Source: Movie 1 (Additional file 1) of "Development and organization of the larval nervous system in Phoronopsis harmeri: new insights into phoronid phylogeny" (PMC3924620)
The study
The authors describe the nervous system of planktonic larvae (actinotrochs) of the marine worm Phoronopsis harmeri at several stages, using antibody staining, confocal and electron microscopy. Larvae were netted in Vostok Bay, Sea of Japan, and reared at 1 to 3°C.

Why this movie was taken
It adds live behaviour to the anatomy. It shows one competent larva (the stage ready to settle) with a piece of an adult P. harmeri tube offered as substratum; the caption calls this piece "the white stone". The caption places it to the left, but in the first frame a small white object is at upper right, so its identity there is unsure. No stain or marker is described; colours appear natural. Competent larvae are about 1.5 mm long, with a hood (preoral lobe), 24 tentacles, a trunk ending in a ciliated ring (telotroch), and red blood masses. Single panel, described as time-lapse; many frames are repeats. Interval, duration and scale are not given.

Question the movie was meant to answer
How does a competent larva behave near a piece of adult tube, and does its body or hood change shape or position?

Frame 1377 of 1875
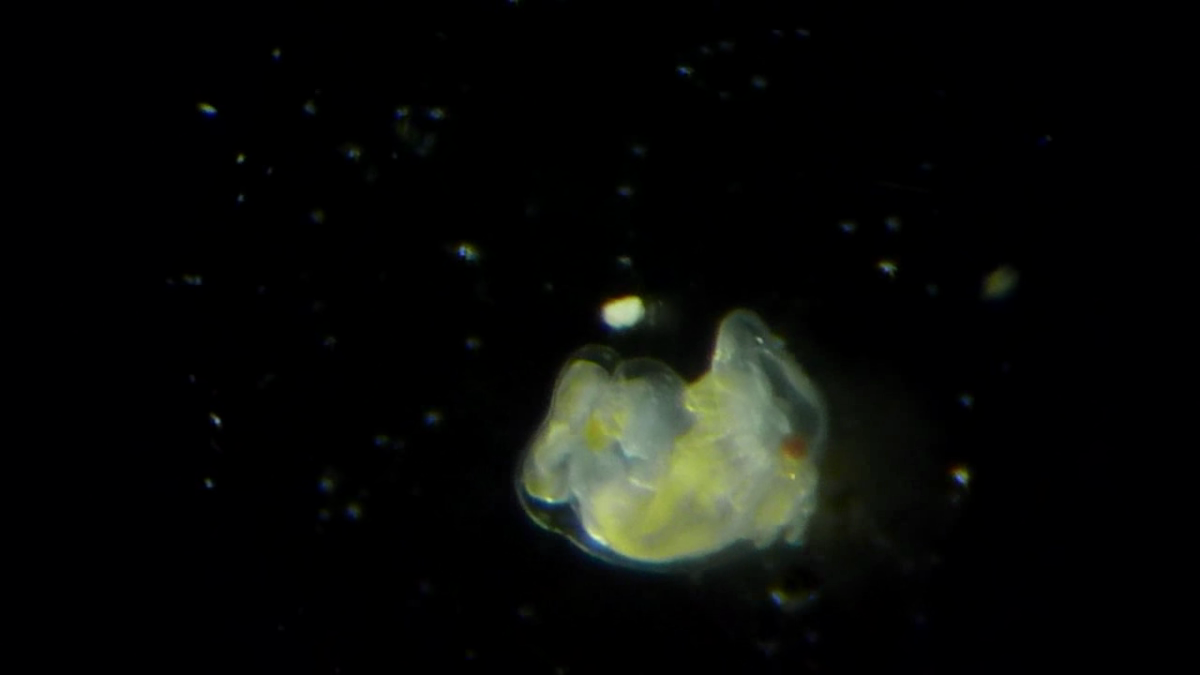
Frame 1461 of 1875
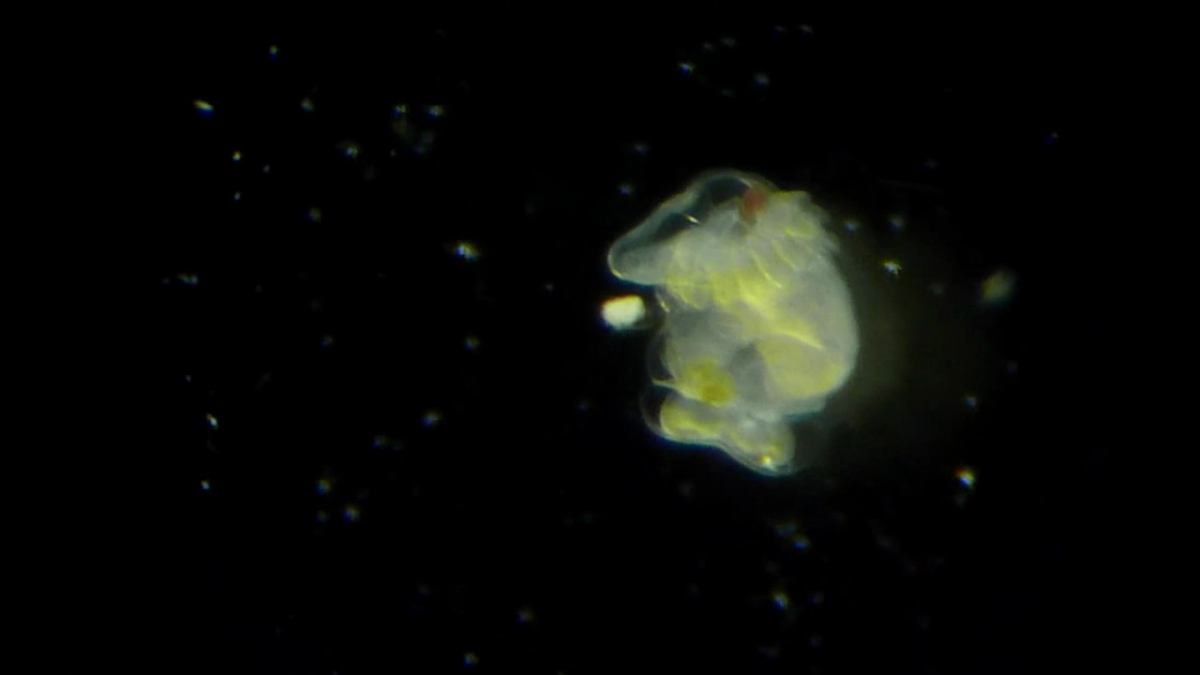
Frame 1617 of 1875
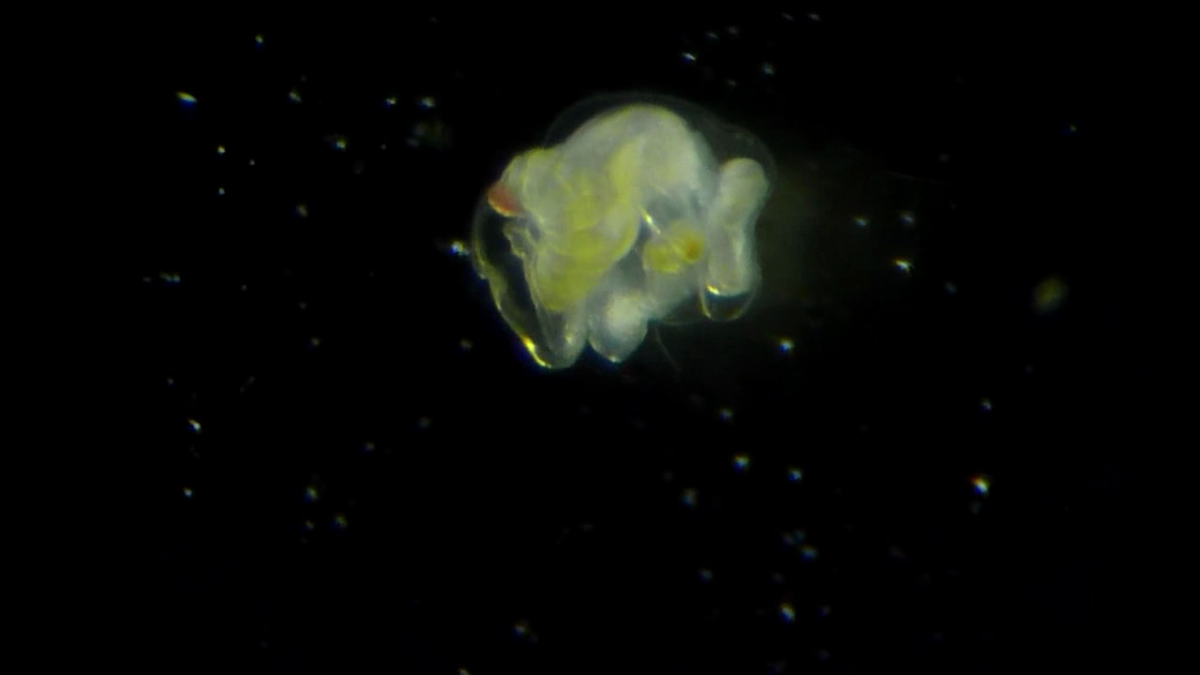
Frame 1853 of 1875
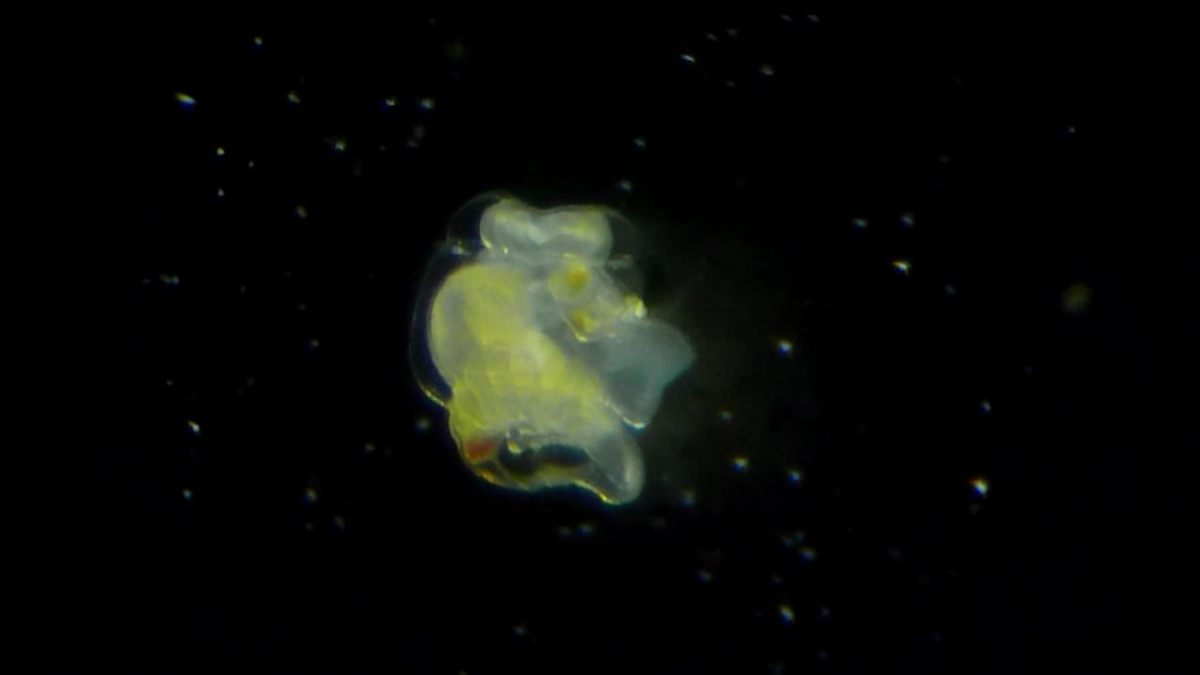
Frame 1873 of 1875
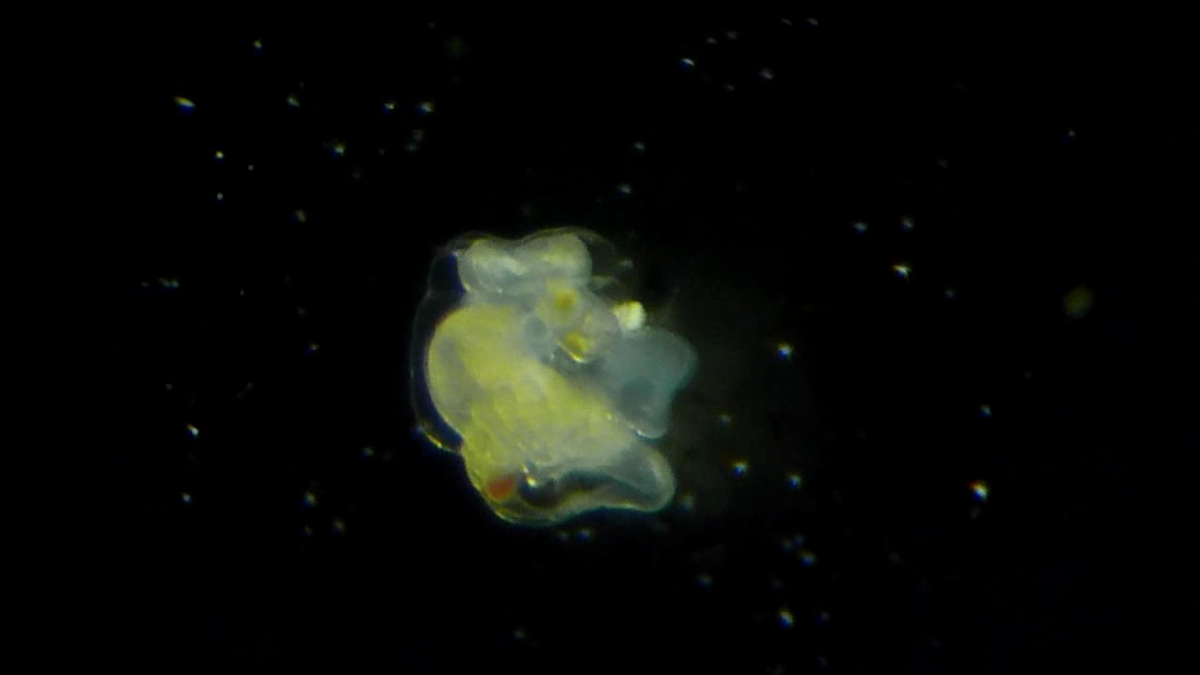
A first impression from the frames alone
Translucent ventral lobe that may be the first protrusion of the metasomal sac. In frames: a lobe becomes exposed between hood and ring after the contraction, reaching a broad, smooth sheet by 1819–1873. It is not the pale object, which is seen separately at its base at 1853–1873. It has the greyish translucence of the mass seen between stomach and ring at 1338–1377. Known from other work: the sac opens ventrally beneath the tentacles and everts under coelomic pressure. Inference: early or stalled eversion. Against this, much of the growth comes with turning, and inflated ventral wall or displaced tentacles could look similar.

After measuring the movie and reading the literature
Larva may begin pushing out its future body
In the one larva filmed, a pale flap appears on the underside after the animal clenches beside a tube fragment; it is probably the first part of the pouch that turns inside out to become the adult body, the known start of metamorphosis, but the film cannot prove which tissue it is.

What could not be shown comes first. The movie holds one larva and no control. Growth of the lobe free of body roll was tested and not established, its tissue cannot be identified from brightfield images, and the film ends before the outcome.

A competent actinotroch circles near a fragment of adult tube, then shortens and curls; its silhouette falls from 420-514 px to 314-373 px in sampled frames. A new structure then appears on its underside: a clear rim behind the tentacles at 1553-1577, a rounded flap by 1609-1689, a broad greyish sheet by 1737-1873. There is no splice here. The tube fragment is a separate object that hardly moves; it seems to show through the lobe and ends beside its base. So the first reader's observation stands, for 1 of 1 larva.

Growth is less secure. With in-plane rotation removed, the grey area rises from about 740 px at 1609 to 5,420 at 1873. But when the body is registered without the lobe, the view is steady only from 1741 to 1801. There one measure of the lobe rises 23%, another is flat after 1753, and a third rises 6% while the hood, used as control, rises 8%. The lobe changes outline over 1749-1845, but the hood changes shape as well. Most of the enlargement therefore falls where turning or bending could expose it.

The best reading is still the beginning of metasomal sac eversion, at about 62%. The place fits: the sac opens under the tentacles and fills most of the trunk (Fig 4; Fig 5G). A grey mass lies there beforehand. The order fits: metamorphosis in this species starts with a great contraction, followed by eversion of a flexible sac. Against it, no gut enters the lobe, no worm-like trunk forms and the contraction is weaker than published. The far wing of the hood is a serious rival at about 22%; the lobe's first appearance on the trunk side of the tentacles argues against it. A folded or swollen ventral wall is next. Pressure as the cause is inferred from other papers. Calling it stalled is unsupported.

Even if right, this is known biology. The caption says the larva then begins to metamorphose, though the passages read name no lobe, and PMC4618516, the nearest paper, describes the same sequence with live photographs. What is left is a lobe lying over a tube fragment in one larva, which supports no claim about the tube. Interest is low.

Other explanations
1) Far wing of the hood, or oral-field edge, brought into view by roll or bending (about 22%). For: the hood is also grey-translucent and has large lateral wings (Figs 3A, 5H-I); the lobe's lower corner has a bright rim like the hood's at 1845-1873; the big area changes coincide with falling registration. Against: the lobe first appears on the trunk side of the tentacle fan, continuous with the ventral wall (1553-1609). 2) Inflated or folded ventral trunk wall without eversion (about 12%). For: a clear bulge is there from 1273. Against: that bulge looks thin and empty, the lobe evenly greyish. 3) Displaced tentacles (about 3%). Against: tentacles are yellowish ridged fingers; no finger shape or ciliary fringe is resolved on the lobe, though cilia may be below resolution. 4) The tube fragment (about 1%): excluded by its separate, nearly fixed position.

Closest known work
Nearest: PMC4618516 (opened, text and legends; its images not viewed): P. harmeri from Vostok Bay; great contraction, then eversion in about 5 min; the Fig 3a-f legend lists live photographs from first contraction, through length halved and start of eversion, to full eversion. PMC3658900 (opened): same sequence, time-lapse movie, body shortened two- to threefold, eversion about 3 min. PMC4026883 (opened): movie of the start of metamorphosis with eversion. Their movies were not available here. Same: order, place, flexible sac. Different: here only a lobe is seen before the movie ends, and contraction is weaker. Left as new: only that the lobe lies over or beside a tube fragment in one larva.

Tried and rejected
Lobe as the tube fragment: rejected by position. Editing jump: rejected. In-plane rotation as the whole cause: rejected, the lobe still enlarges in rotated frames. Roll as the cause of much of the growth: tested by registering the body without the lobe, with the hood as control, and NOT rejected. Colour mask before about 1605 and whole-silhouette teal area: not used as lobe measures. Yellow-spot spacing as a roll gauge: discarded, because the detector switched spots between frames 1761 and 1773. Stalled eversion: untestable.

